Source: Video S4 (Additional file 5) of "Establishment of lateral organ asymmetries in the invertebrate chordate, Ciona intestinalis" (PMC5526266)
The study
The authors examine left/right patterning of the heart and endodermal organs in the tunicate Ciona (Ciona robusta / intestinalis type A), using fixed embryos, larvae and juveniles, drug inhibitors and live imaging.

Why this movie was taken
It is one of three confocal time-lapses, each of a different embryo, made to follow heart progenitor position, shape and membrane behaviour over roughly Stages 24-27 (late tailbud to larva). No drug treatment is stated. Green is Mesp>GPI:GFP, a membrane-targeted GFP driven by the Mesp enhancer to label heart progenitors; the same lineage also gives atrial siphon muscle precursors, and the paper marks anterior tail muscle cells in a related Mesp reporter image. Grey shows the embryo's outline. Single panel, ventral projection; anterior is to the left in the matching figure. The printed clock runs from 0 to about 6 h over 91 frames (about 4 min per frame if evenly spaced). Scale bar 30 µm. The meaning of the colour bar at bottom right is not given.

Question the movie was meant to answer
How do the position, shape and membranes of the labelled cells behave over this period, and do the cells show signs of active migration?

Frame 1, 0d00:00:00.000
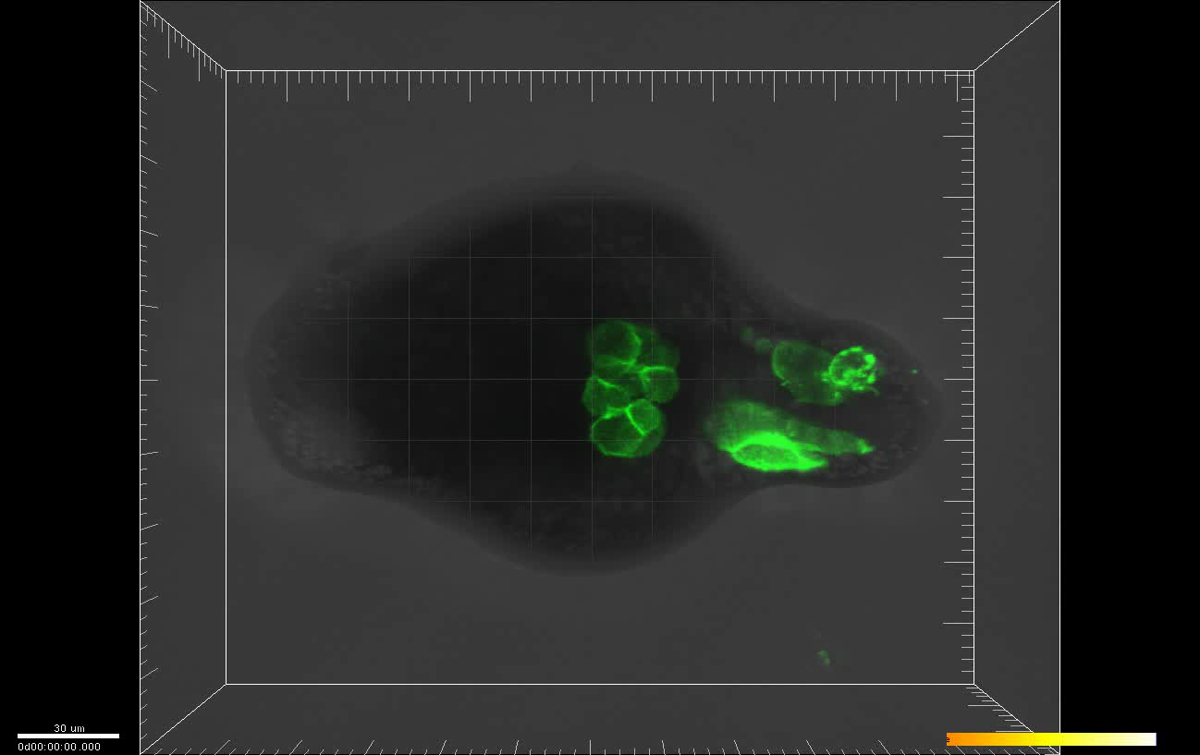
In *Ciona*, the heart comes from two Mesp-expressing founder cells, one on each side. Other work shows that each founder's descendants split in fate: FGF-activated trunk ventral cells migrate forward beneath the trunk epidermis, while their sisters stay behind as anterior tail muscle. The migrated cells then divide asymmetrically twice. The first division gives small medial first heart precursors and large lateral cells; the second splits those lateral cells into small medial second heart precursors and large lateral atrial siphon muscle founders (PMC5809146). Membrane-bound GFP from the Mesp enhancer outlines this whole lineage, so the movie can test whether the heart progenitors keep crawling with active protrusions, or shift through division, rearrangement and growth of the body around them.

The first migration already looks complete. A compact cluster of roughly eight labelled cells bridges the ventral midline in the rear half of the trunk, so descendants from the two sides have probably met. Large cells lie at the two lateral ends and smaller ones near the midline, which fits the stage after the first unequal division. The reporter is strongest where cells abut, as expected where two membranes adjoin, and free edges are rounded, with no obvious lamellipodia or filopodia.

Separately, labelled cells at the tail base form two lateral groups, most likely anterior tail muscle. One side has elongated, spindle-shaped cells; the other includes a rounded cell with patchy, clumped membrane, possibly unhealthy.

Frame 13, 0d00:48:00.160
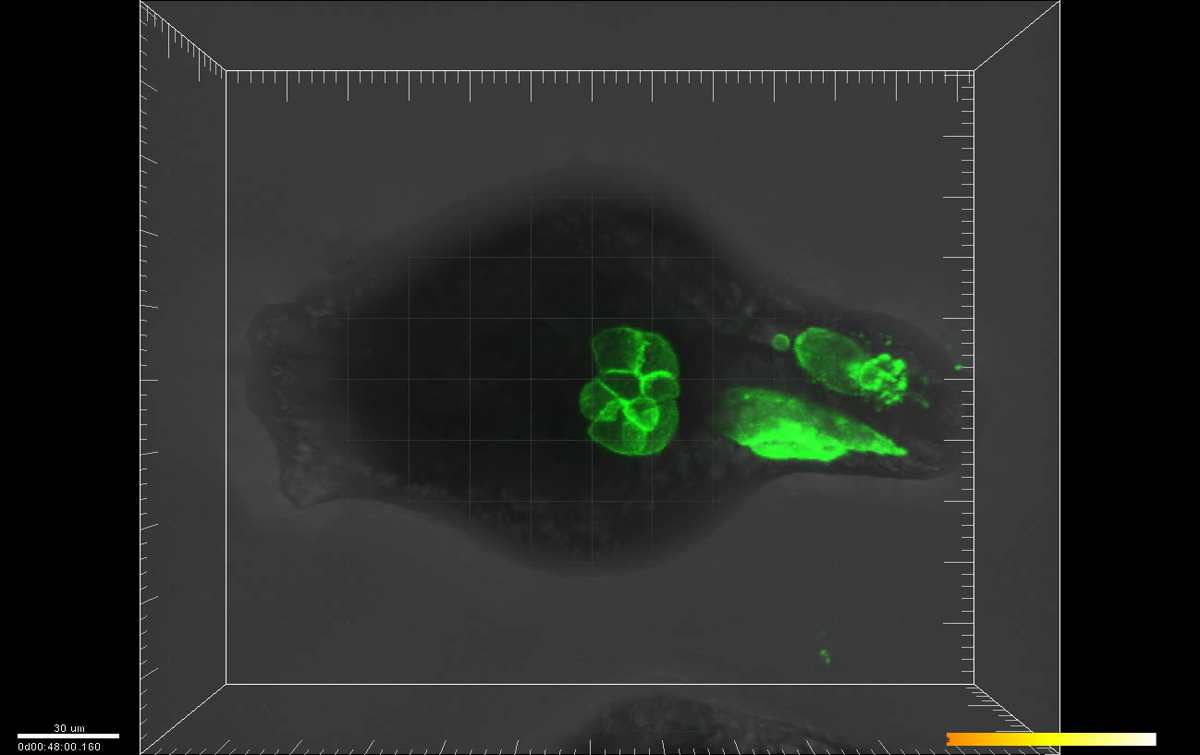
The heart-lineage cells hold their place in the rear trunk rather than travelling. Over 48 minutes the cluster's ends shift by only about 1-2 µm and its size hardly changes. Its outline looks smoothest around 0:16, then notches between bulging cells reappear, so any compaction is slight and not sustained. Inside the group, the membrane reporter sharpens along the contacts, including the border between the two large cells at one lateral end. A dimmer cell was already there at the start, so this need not be a division; firmer adhesion or a slight change of tilt would do. Free edges stay smooth, with no visible protrusions, which argues against active crawling in this interval.

The body around them is reshaping. The tail base narrows as its labelled muscle cells stretch tailward: the rear tip of the spindle-shaped group moves back about 10 µm, while its front end moves only about 3 µm. The gap to the heart cluster therefore widens by just a few micrometres, as expected if the tail is elongating and its muscle lengthens with it. At the front of the trunk, the rounded tip becomes blunt with projecting corners, consistent with adhesive papillae emerging.

The patchy tail cell grows more fragmented, with small membrane pieces nearby, strengthening the view that it is unhealthy.

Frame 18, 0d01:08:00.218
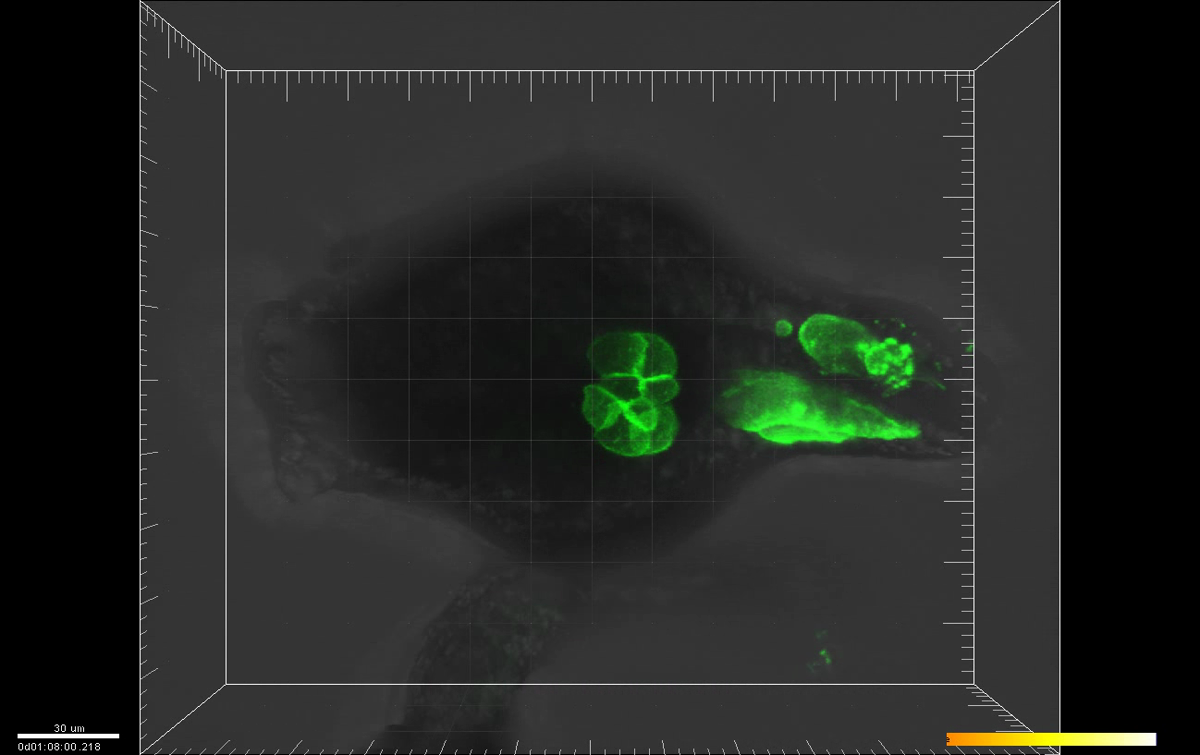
The heart-lineage cells hold together as a stable group, making only small adjustments at their contacts. Over 20 minutes the cluster stays in the same part of the rear trunk and keeps its overall size, outline and notches. One forward-facing cell near the midline rounds out briefly around 1:00 and relaxes again by 1:08, so its bulge is not an advance. At the lateral end on the spindle-shaped muscle's side, the border between the two large cells stands out around 1:00 and then softens, which could be a change in tension or tilt. I see no clear division or cell exchange. Free edges remain smooth, again giving no evidence of crawling, though very fine or brief protrusions could be missed.

The tail base tilts sideways, and labelled cells on both sides shift with it by only a few micrometres, so tissue bending carries them passively. Tail growth could contribute, as could pressure from the unlabelled, curved, tail-like body that swings up against the flank; its ownership is unclear. The clumped tail cell stays fragmented without obvious recovery.

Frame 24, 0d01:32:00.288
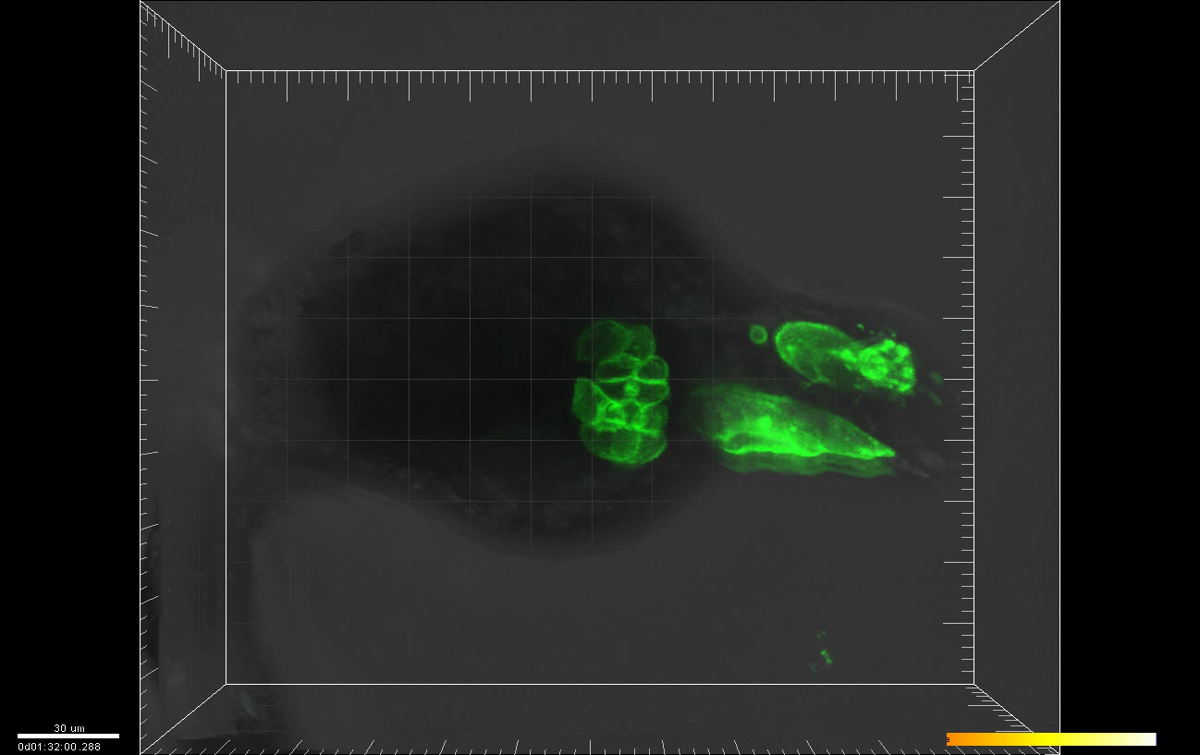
The large lateral heart-lineage cells divide one after another, each placing a small daughter toward the midline. On the flank in line with the spindle-shaped muscle, the rear cell bulges and turns lumpy at 1:16, as cells often do around cytokinesis. By 1:20 it is smooth again, with a small rounded cell on its inner side. The front cell of that flank gains a small, bright inner neighbour by 1:24. The opposite flank turns lobed at 1:28, and by 1:32 two small cells lie inside its larger outer ones. Division is therefore staggered, and unequal in the same direction on both sides. That matches the known second asymmetric division, which gives small medial second heart precursors and large lateral atrial siphon muscle founders (PMC5809146), although the reporter cannot show fate.

The group goes from roughly eight outlines to about twelve and spreads about 6 µm across the body, to roughly 43-44 µm, while its front-to-back width barely changes. The brief lumpy bulge leaves no advance, so it reflects division rather than crawling.

The tail-base muscle groups tilt and move closer to the cluster, and one group shows a doubled edge. The embryo has probably rolled or bent; movement during the scan could also double that edge, so exact cell counts remain uncertain.

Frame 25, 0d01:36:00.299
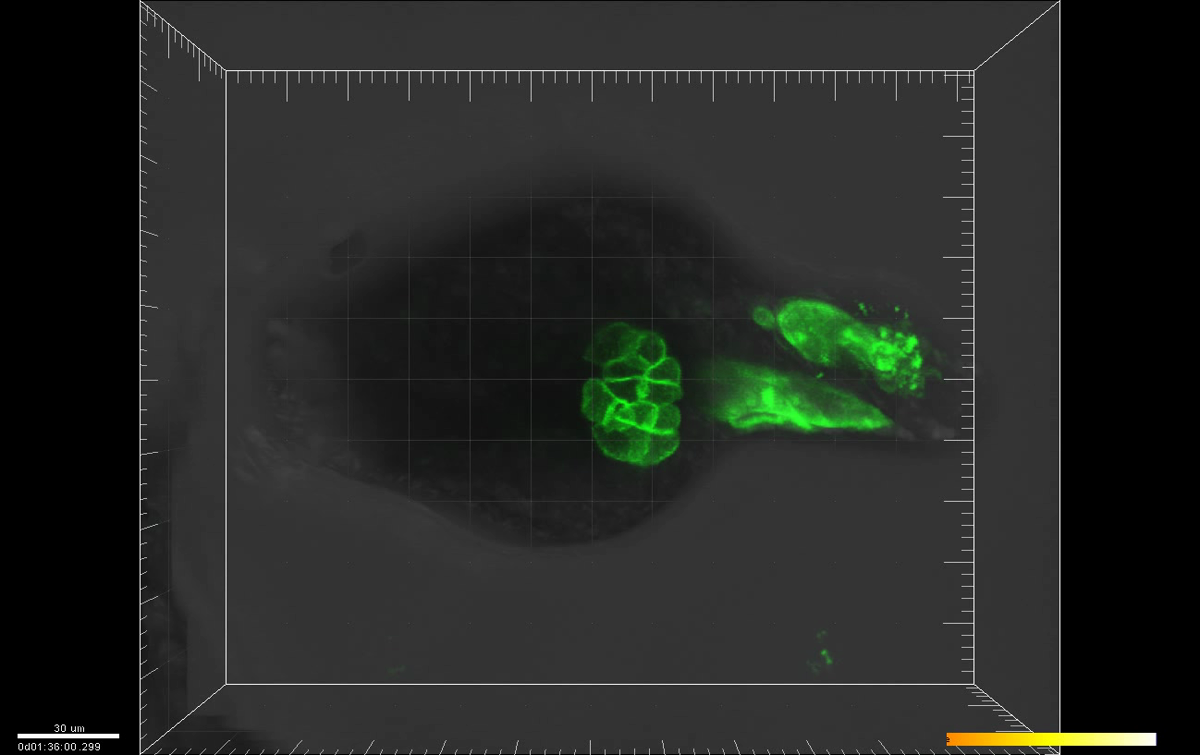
The whole embryo has probably twitched or rolled, carrying the heart-lineage cells with it. The cluster moves about 3 µm toward the tail, the front of the trunk shifts the same way, and the tail base swings sideways by roughly 4-7 µm. The doubled edge beside one tail-muscle group disappears, so it was tied to the movement, either through a brief roll or because the embryo moved while being scanned. Early muscle contraction could drive this, but neighbouring bodies could also have shifted the embryo.

The heart-lineage cells keep their neighbours and the same span across the body, about 43 µm. The small inner cells stay in place despite the change in pose, strengthening the case for recent unequal divisions, and on the later-dividing flank the rear outer cell is still small and round. The new contacts look straighter and sharper, and rear-facing cells bulge with notches between them, as expected if daughters are settling under cortical tension and adhesion. I see no leading protrusions, so this displacement looks passive.

The unhealthy tail cell is still breaking into rounded pieces, and the small labelled sphere near that group now touches the neighbouring muscle cell.

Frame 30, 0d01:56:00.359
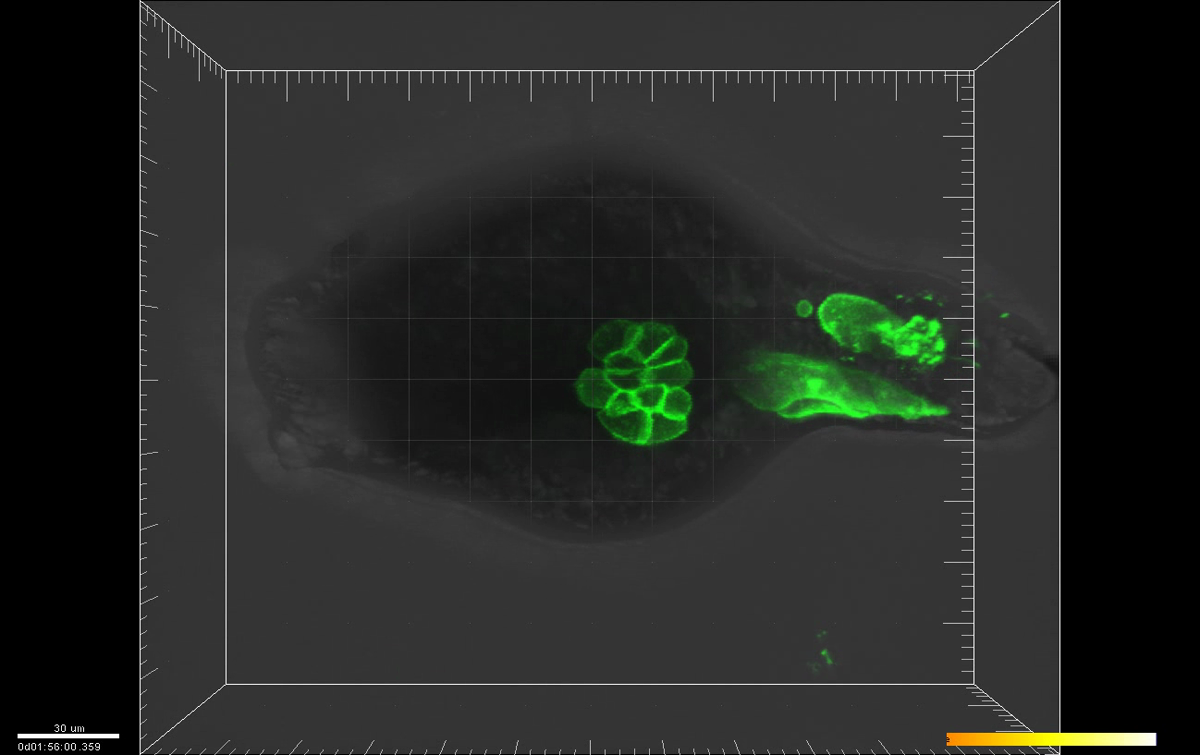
The heart-lineage cells are repacking into a group that is shorter across the body and longer front to back. Over 20 minutes the cluster's span falls steadily from about 43 to 38 µm, while its length along the body grows from about 29-31 to 34-36 µm, so the earlier sideways spread was not lasting. Between 1:40 and 1:48 the borders between the front and rear large cells sharpen again at both lateral ends. These borders were already visible around 1:00 and blurred while the cells divided and the embryo moved, so they mark older neighbours settling back against each other rather than new cytokinesis. One forward-facing cell bulges further, but its edge stays round and smooth, so pressure from packing fits better than crawling.

The tail muscle cells jump back about 12 µm within four minutes, then drift only about 5 µm. The spindle-shaped group looks longer immediately and then stops lengthening, so the tail probably swung into a new pose as the neighbouring body disappeared. The small labelled sphere separates from the muscle again, so its contact was temporary.

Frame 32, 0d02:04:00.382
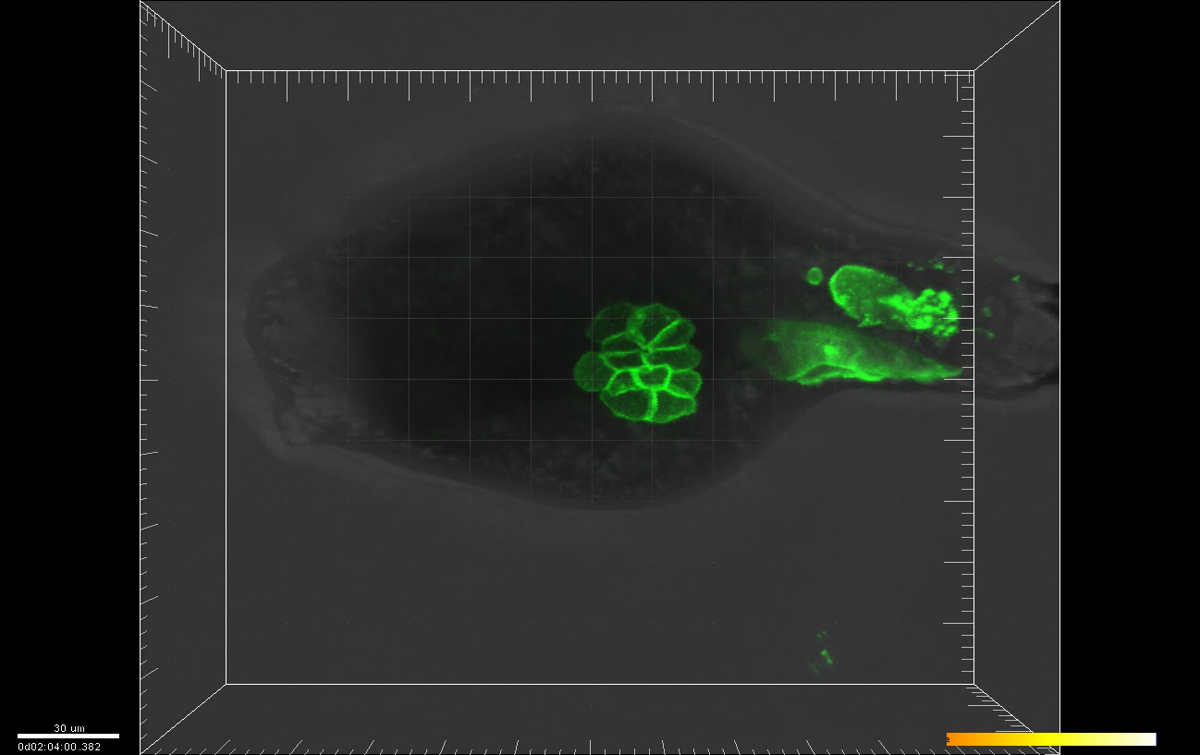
The heart-lineage cells keep repacking into a longer, narrower group while the embryo pivots around them. Over eight minutes the cluster lengthens from about 34 to 37 µm along the body and narrows slightly, from about 37 to 35 µm across. Its forward-most cell stays level while its rear cells shift about 3 µm toward the tail, matching the tail muscle. The group is therefore probably being stretched or tilted along with the rear trunk, rather than pulled ahead by its leading cell. That cell now looks rounder and more pinched at its base, with a smooth edge, which again does not suggest crawling.

Cells keep their neighbours, and the sharp contacts at both lateral ends persist, favouring true cell boundaries. Near the midline several contacts now converge more tightly, as expected when junctions shorten during local rearrangement, though a roll could also do this.

The tail base swings sideways about 8-9 µm, the cluster about 5-6 µm and the front of the trunk less, so this sideways movement is passive.

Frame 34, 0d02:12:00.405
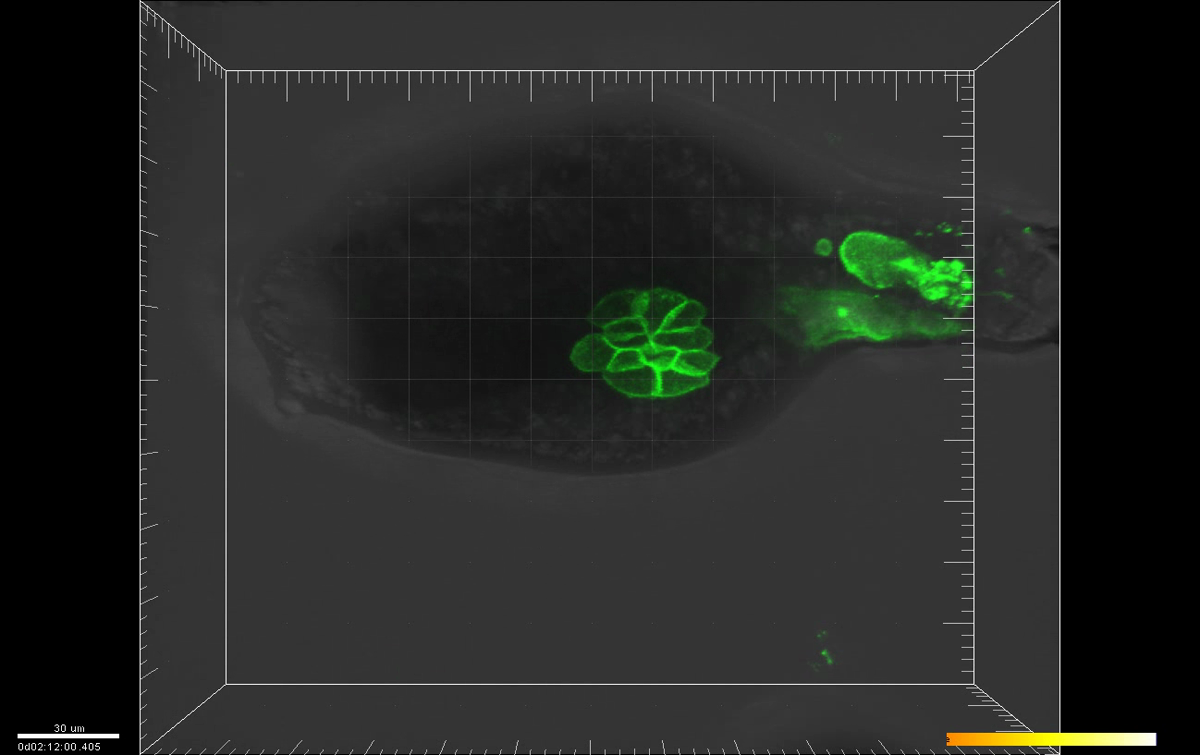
The heart-lineage cells are still converging into a longer, narrower group, now faster: over eight minutes the cluster extends from about 37 to 44 µm along the body and narrows from about 36 to 33 µm. Both ends move apart. The forward cell advances only 1-2 µm, while the rear edge shifts back 5-6 µm, more than the 3-4 µm of the rounded tail muscle cell. Being carried with the tail therefore no longer explains all of it; cell rearrangement or flattening probably contributes.

The small polygonal cell near the midline is squeezed flat as its neighbours close in, as junction shortening would do, though it could also be sinking from view. One rear cell now ends in a point, perhaps a small protrusion or a corner under tension; the forward cell stays smooth and round.

The trunk and tail base shift sideways about 10 µm, but the cluster only about 6 µm, and the spindle-shaped muscle's sharp edge blurs. The embryo is probably rolling, so part of the cluster's shape change may be tilt.

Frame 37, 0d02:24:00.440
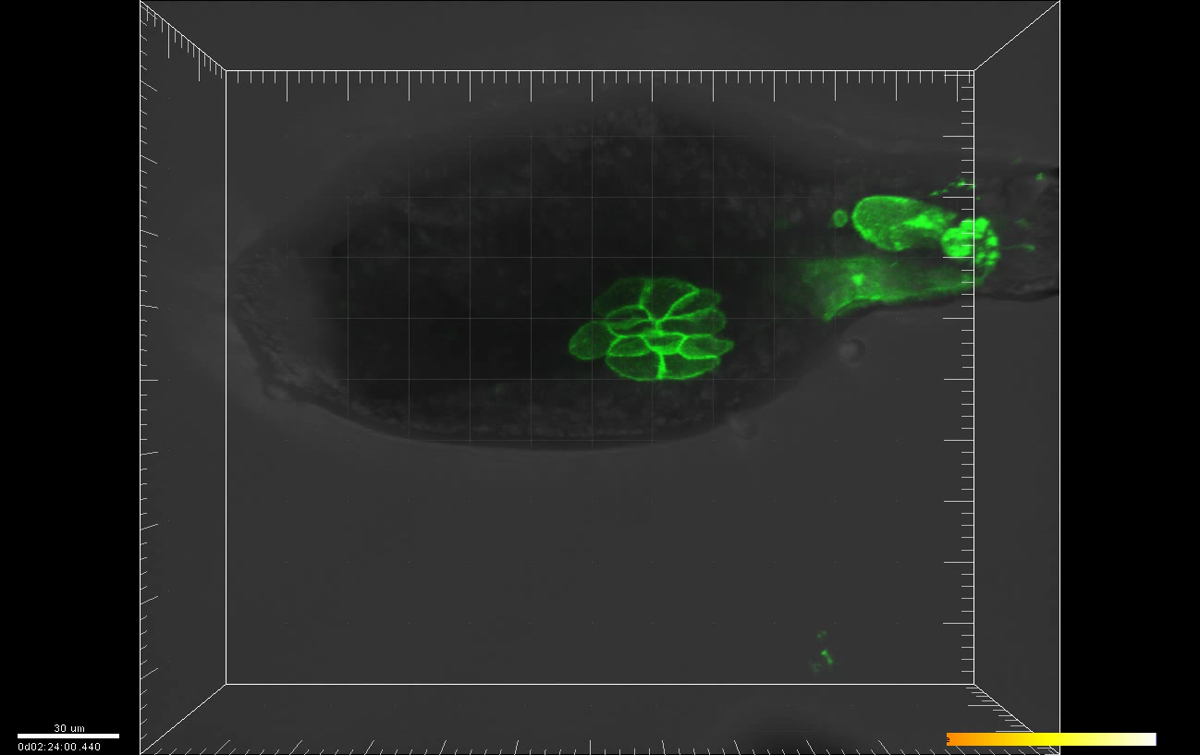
The heart-lineage cells keep stretching along the body axis as the trunk around them slims and lengthens. Over 12 minutes the trunk at heart level narrows from about 104 to 92 µm, while the cluster grows steadily from about 44 to 48 µm long and narrows from about 33 to 30 µm. The trunk's front moves forward about 4 µm, yet the leading heart cell barely moves, while the rear heart cells and the nearest tail muscle both shift back about 4 µm. The lead cell therefore gains no ground within the trunk, which argues against forward crawling. Narrowing and lengthening of the trunk probably stretch the cluster, with cell elongation adding to it. The group also lies closer to one flank than the other, so the embryo is probably partly rolled; a roll about the long axis could narrow the group in this view, but would not lengthen it.

The small midline cell remains clearly outlined as a flat, elongated profile, weakening my suggestion that it was sinking. The rear cell's point persists but moves with its neighbours, fitting a tensioned corner better than a leading protrusion.

The fragmented tail cell rounds into a tighter clump and draws back from the intact muscle cell, still without recovery.

